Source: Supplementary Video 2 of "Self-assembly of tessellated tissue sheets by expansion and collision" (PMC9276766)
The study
The authors pattern millimetre-scale monolayers of MDCK-2 wild-type dog kidney epithelial cells with silicone stencils on collagen IV-coated plastic, remove the stencils, and film how neighbouring tissues of various shapes behave.

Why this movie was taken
It shows a pair of rectangular tissues of the same cell type, untreated, separated by a gap at the start. Each was labelled beforehand with a different CellBrite membrane dye (red or orange), displayed as green (left tissue) and magenta (right tissue); grey is phase contrast. Dye is diluted as cells divide and spread, so its brightness does not measure cell number. Two panels show the same field: left, raw fluorescence over phase; right, computer-segmented colour over phase, each tissue pixel assigned to one colour by relative dye brightness. 4x objective, one frame every 20 min, clock 0 to 2880 min (48 h); imaging began about 30 min after stencil removal. Scale bar 1000 µm.

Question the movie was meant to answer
How do the two tissues and their labelled cells behave over time, and how does the segmented view compare with the raw dye signal?

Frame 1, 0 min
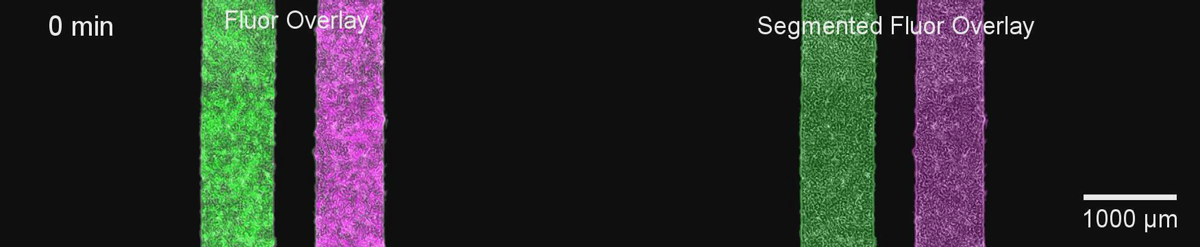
Two MDCK epithelial sheets, each about 0.7-0.8 mm wide, face each other across roughly 0.4 mm of bare collagen IV. In such sheets, E-cadherin junctions link neighbouring cells and their actomyosin, while integrins grip the collagen. Removing the stencil gives the border cells free space. In other MDCK experiments, these cells then extend lamellipodia and pull on followers, which also crawl themselves, while division supplies more cells.

Both sheets are still close to their moulded state, with nearly straight borders and an empty gap. About 30 min after release, the close-up shows only short, faint projections and an occasional bulging cell along one outer border, probably the first protrusions, though ragged edges left by the stencil could look similar. Each sheet has two free edges, so the outer ones serve as a built-in comparison for the edges that will face a neighbour.

The membrane dyes record which sheet a cell came from. Because the cells are otherwise the same type, the experiment can ask whether the sheets stop, mix or displace one another if they meet. Dye signal is patchy within each sheet, probably from uneven uptake and cell packing; segmentation replaces this with a uniform identity, so it reports origin, not dye load.

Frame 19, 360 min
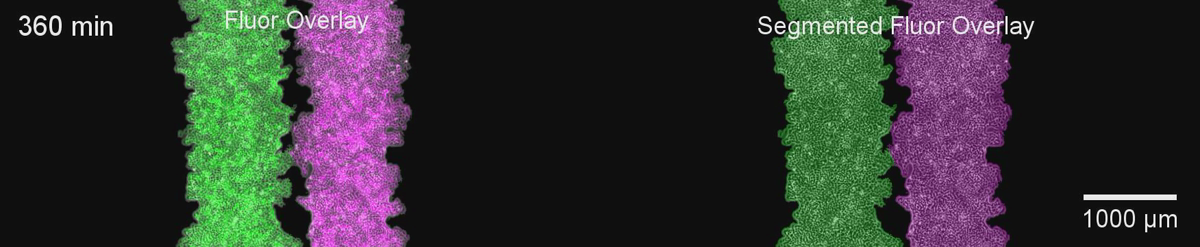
The border cells have turned into collective migrants, and both sheets now spread from all their free edges. Advance was slight in the first hour, then quickened: each sheet widened by roughly 40%, with the longest fingers some 0.2-0.3 mm out. That is a small fraction of the 48 h, so cell crawling and flattening probably contribute more than division.

Outer borders advance about as much as inner ones, arguing that free space, rather than attraction to the neighbour, drives migration. Multicellular fingers roughen the borders; in other MDCK work, leader cells pull followers through cadherin junctions, with actomyosin cables restraining the flanks.

Between about 240 and 300 min, opposing fingers first meet, and by 360 min several contacts leave bare pockets between them. Two fingers of one sheet also merged around a small hole, which then closed, so MDCK edges can rejoin within a sheet. Dye thins in the outermost, probably flattened cells, yet segmentation still assigns them fully to their sheet.

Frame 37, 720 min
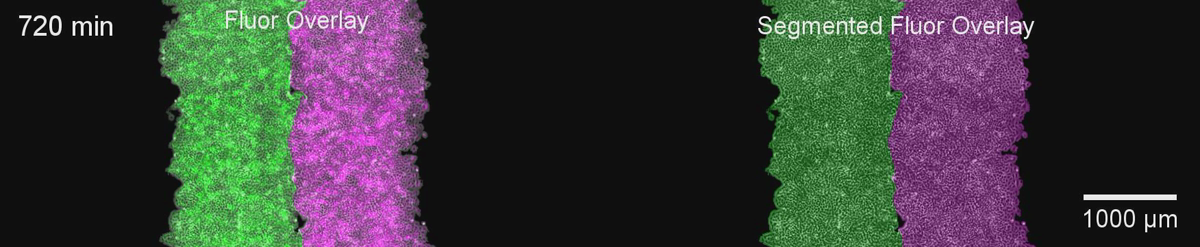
The two sheets have closed nearly all of the gap and now meet along one continuous boundary, with only a small pocket or two left. The pockets shrank gradually, from scattered finger contacts at 360 min to near-complete closure by 660-720 min. Their border cells probably crawled into the remaining space, perhaps helped by actomyosin tension around each pocket.

Where the sheets touch, neither visibly overruns the other. Protruding cells probably lose their free-edge polarity on contact and may form E-cadherin junctions across the boundary, though junctions cannot be resolved here. The raw dyes also switch sharply at this line, so the lack of mixing is not just produced by one-label-per-pixel segmentation. The boundary's gentle waves probably record which fingers arrived first.

The outer borders kept going, but unequally: one gained about 0.16 mm in six hours (roughly 26 µm/h) and the other about 0.23 mm (38 µm/h). Both moved fastest until about 8 h, then eased, as fingered MDCK fronts also do in other work after an early overshoot (PMC7498264). Migration has therefore stopped locally at the contact rather than throughout the sheets. Outer clefts are narrowing too, as neighbouring fingers of one sheet broaden and merge.

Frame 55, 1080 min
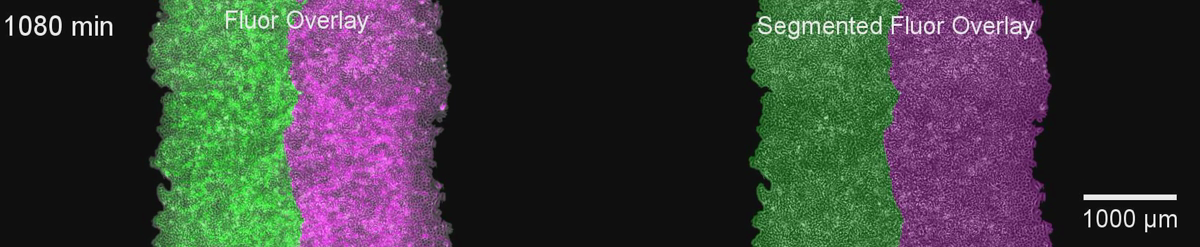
The joined sheets now behave like one layer that keeps spreading outward from its two remaining free edges. The last pockets between them closed within about 1-2 h, and the outer borders then advanced steadily, by roughly 0.13 mm on one side and 0.2 mm on the other (about 20-35 µm/h). Migration therefore continues wherever cells still face bare collagen.

The shared boundary stays sharp in the raw dyes as well as the segmentation. Its waves deepen by only a few tens of micrometres, with one sheet bulging slightly into the other at mid-height, so neighbouring cells probably shift together under small local imbalances in pushing or pulling rather than trading places.

Dye is thinnest in a widening band along the outer margins, where the border cells look larger and flatter, and is much brighter nearer the boundary. Only this contrast within a frame is informative, because the summed displayed signal has risen since the start, which dye itself could not do. Cells near the free edges are probably stretching, with division also diluting their dye, more than those nearer the contact. An outer cleft present at 720 min also sealed quickly, while new fingers kept the edges ragged.

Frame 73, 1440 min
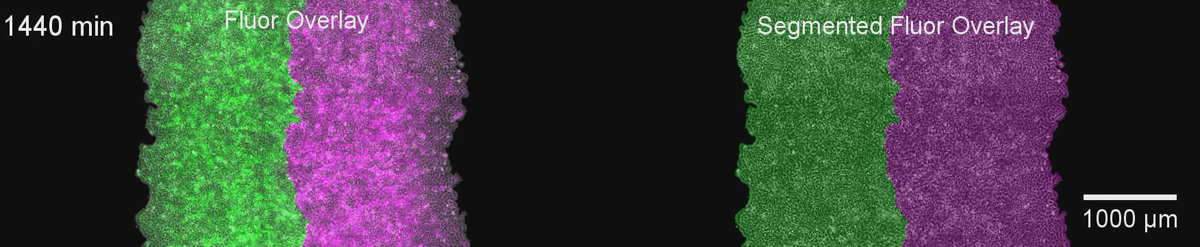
The merged sheet keeps spreading from its two outer edges while its internal boundary stays almost fixed. Those edges gained about 0.15 mm and 0.19 mm in six hours (roughly 26 and 32 µm/h), close to the previous interval, so free-edge migration shows no clear slowing. The boundary became more jagged at the scale of small cell groups, shifting locally by up to about 90 µm, but neither dye moves into the other sheet. Neighbouring cells probably jostle locally, while junctions and crowding limit exchange.

At the close-up edge, a few border cells sit loosely ahead of the sheet around 1200-1320 min, beside a notch. By 1380-1440 min the sheet has largely reached them and filled the notch, so weakly attached cells seem to be reabsorbed rather than dispersing. One strongly dyed border cell lengthens from about 80 to 170 µm as it travels outward with the front. It can be followed back to the tip of the first large finger before 360 min, so it is probably a big, long-lived leader. Its dye far outlasts that of its neighbours, suggesting that it has divided less or not at all. The dye-poor margin persists, and segmentation correctly keeps it assigned to its sheet.

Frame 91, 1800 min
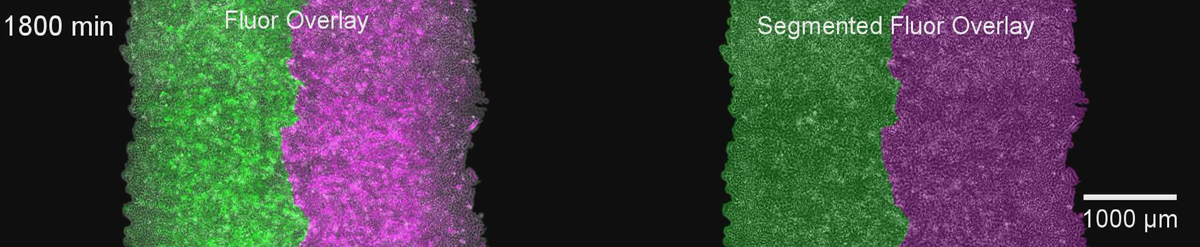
The joined sheets are still a single layer that crawls outward while holding its internal boundary. The outer edges gained about 0.16 and 0.2 mm in six hours (roughly 26 and 33 µm/h), so 30 h after the start migration shows no clear decline, and the same side still leads.

Along one outer edge, old notches filled until the front became a row of short, fairly even lobes. At the opposite edge, a recessed stretch gained about 0.2 mm while the elongated, strongly dyed border cell kept its place at the tip of a lobe. A loosely attached cell group stands ahead of the recessed front at 1500 min, is missing at 1520-1560 min, and is back at the same place at 1580 min. It was therefore probably there all along and only left out of the tissue outline, rather than retracted. By about 1640-1680 min the sheet has reached it and taken it in, so followers close up on scouts that get ahead, which limits finger growth.

The boundary shifted by only some tens of micrometres, and the raw dyes remain unmixed. The dye-poor margin, with its coarser cell texture, has widened, consistent with spreading near the free edge; division probably adds to the dilution.

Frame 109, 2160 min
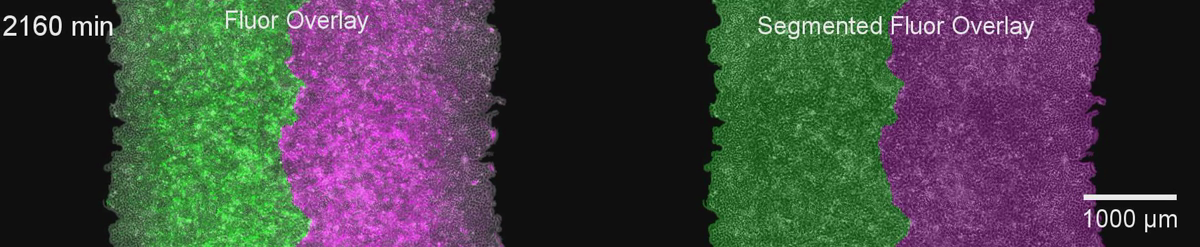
The joined layer keeps crawling outward, and its lagging border cells are catching up with their leaders. Both outer fronts gained about 0.17-0.2 mm in six hours (roughly 30 µm/h), still without clear slowing. In the close-up, recessed stretches advanced about 0.25 mm while the leading finger gained nearer 0.2 mm, so the front levels out even as small notches persist.

That finger starts as a rounded group on a thin stalk, gains a broad base by about 1980 min, then tapers again without detaching. Followers probably supported it through cadherin junctions.

The two tissues together now span about 4.2 mm, more than 2.5 times their combined starting width. Their interior keeps a fine, closely packed texture, so division has probably supplied much of this growth alongside flattening at the margins. The internal boundary barely moves and the raw dyes remain unmixed.

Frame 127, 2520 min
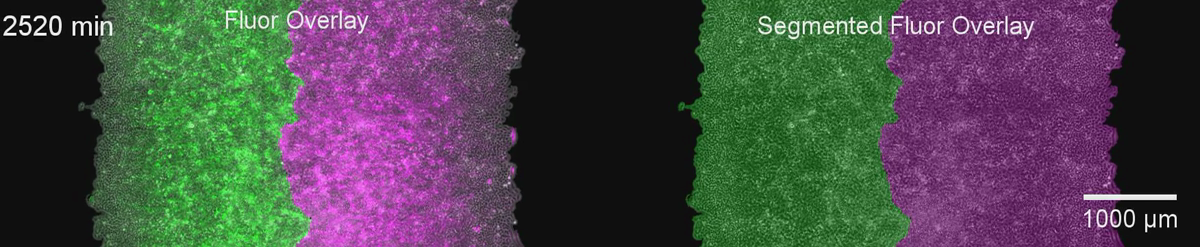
The joined layer still crawls outward at about 30-35 µm/h, gaining roughly 0.18-0.2 mm per side and now spanning about 4.6 mm. Crowding in the interior has therefore not slowed free-edge migration.

The long-lived finger in the close-up failed. Its tip frayed into several thin projections by 2220 min and rounded cells by 2240 min, and by 2280 min only a hooked remnant was left. Leader cells there may have lost traction or cell-cell support and recoiled. However, a cell group shows again just ahead of the front near that place at 2460 min, so some may have come loose and been left out of the tissue outline meanwhile. The recessed border beside it advanced about 0.15-0.2 mm, drawing roughly level with the lost tip, and a deep cleft nearby filled as its flanks converged. On the opposite edge, a lobe already about 0.1 mm ahead at 2160 min narrowed and drew out until, at 2480-2520 min, it ended in a rounded cell group on a thin stalk, about 0.24 mm ahead. New leaders thus arise while others are lost; yet the strongly dyed cell still rides the front.

The internal boundary is nearly fixed and the raw dyes remain unmixed. The dye-poor margin widened again, consistent with continued spreading and division near the free edge.

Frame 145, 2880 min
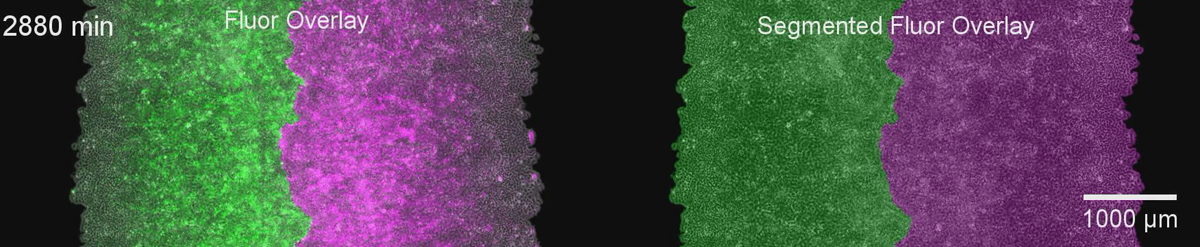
The joined layer crawls outward to the end of the 48 h, gaining about 0.18 mm on one side and 0.22 mm on the other (30 and 36 µm/h) and reaching about 5.0 mm, roughly three times the combined starting width. The densely textured interior still argues for division supplying cells while border cells pull outward.

The stalked group noted at 2520 min is gone one frame later, at 2540 min, and does not return, so it was not a lasting leader. It may have detached or recoiled, though the tissue outline can also drop loosely attached cells. In the close-up, a slit between a shoulder and its recessed neighbour seals between 2640 and 2700 min as the flanks meet, while the hollow beside it is carried outward with the front rather than filled. Another budded group at 2760 min is no longer separate by 2820 min. Most lobes are short-lived, but the strongly dyed, elongated cell still sits on the shoulder at the very edge at 2880 min, beside neighbours with almost no visible dye. Some front cells therefore keep their position for the whole movie, apparently with little or no division.

The internal boundary is almost unchanged and the raw dyes remain unmixed, supporting a stable, mechanically balanced contact. Segmentation preserves each sheet's identity across the widened dye-poor margins, but hides that dilution.

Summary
MDCK sheets spread when border cells at a free edge crawl onto bare collagen and neighbours follow, probably coupled through cadherin junctions. From 0 to 360 min, both sheets advanced from all four borders, and the first fingers met at about 240-300 min. By 660-720 min the gap was nearly closed, and the last pockets filled within another 1-2 h. Inner borders stopped where they met. Outer borders ran fastest (about 40 µm/h) between 3 and 8 h, then continued at about 23-38 µm/h to 2880 min, one side always somewhat ahead. Free MDCK tissues likewise overshoot and settle near 30 µm/h whatever their size (PMC7498264). The joined layer reached about 5.0 mm, roughly three times the combined starting width. Its interior stayed finely textured, so division probably supplied many cells while the margins also flattened, although neither was measured. Most outer fingers were overtaken or lost and clefts sealed, but one strongly dyed cell stayed at the front throughout. Loosely attached groups sometimes vanish and return at the same place because the tissue outline drops them, so single-frame losses are not proof of retraction. The internal boundary stayed within about 30 µm, on average, of the middle of the former gap, as expected if two similar sheets push and pull about equally; in a companion movie, pairs mismatched in width or density displaced theirs.

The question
The movie answers this clearly at tissue scale. The sheets meet, stop locally and join along a sharp boundary without visible mixing or one sheet displacing the other (720, 1440, 2160 and 2880 min), while their outer edges keep spreading. Raw dye and segmentation place the boundary in the same position, and no sizeable patch of one dye appears inside the other sheet. They differ elsewhere: raw dye is patchy and fades toward the outer margins (clearest at 2160 and 2880 min), whereas segmentation gives every tissue pixel full identity. It therefore shows sheet extent and origin, but hides dilution. The movie only partly answers how individual cells behave: at 4x, single-cell crossings, junctions and divisions are not resolved, and segmentation could hide rare mixing.

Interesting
1. The boundary settles into a fixed shape, but not the one it had at first contact. Its bends grow from about 0.15 mm peak to peak at 720 min to 0.26 mm at 1440 min and 0.37 mm at 2880 min, while local shifts fall from about 34 to 11 µm per six hours. Its shape at 1440 min closely predicts that at 2880 min; that at 720 min does so only partly. Small force imbalances may enlarge the bends until crowding jams the cells. The slowing is clear; the cause is uncertain. Nuclear tracking, traction force microscopy and E-cadherin depletion would test it.

2. Within each late frame, dye is faint along the outer margins and much brighter toward the boundary, although cells there also began at free edges. Sustained edge migration may stretch cells and favour division; in freely spreading MDCK tissues the edge zone cycles fast, while the centre of large tissues arrests (PMC7498264). The gradient is clear, but brightness cannot be compared over time because the display total rises about twofold, so dilution near the boundary is unknown. FUCCI imaging, cell-area measurements and mitomycin C would separate stretching from division.

3. One cell may lead for nearly two days. A strongly dyed cell at the tip of an early finger rides within about 0.1 mm of the front to 2880 min, roughly 50 µm wide and 80-170 µm long from 1080 min on, and keeps its dye while neighbours lose theirs. It may be a large, non-dividing leader, which would separate leading from supplying cells. Its persistence is clear; its division history and role are inferred. Nuclear and FUCCI labels would show ploidy and cycling, and ablating it would test whether the front needs it.

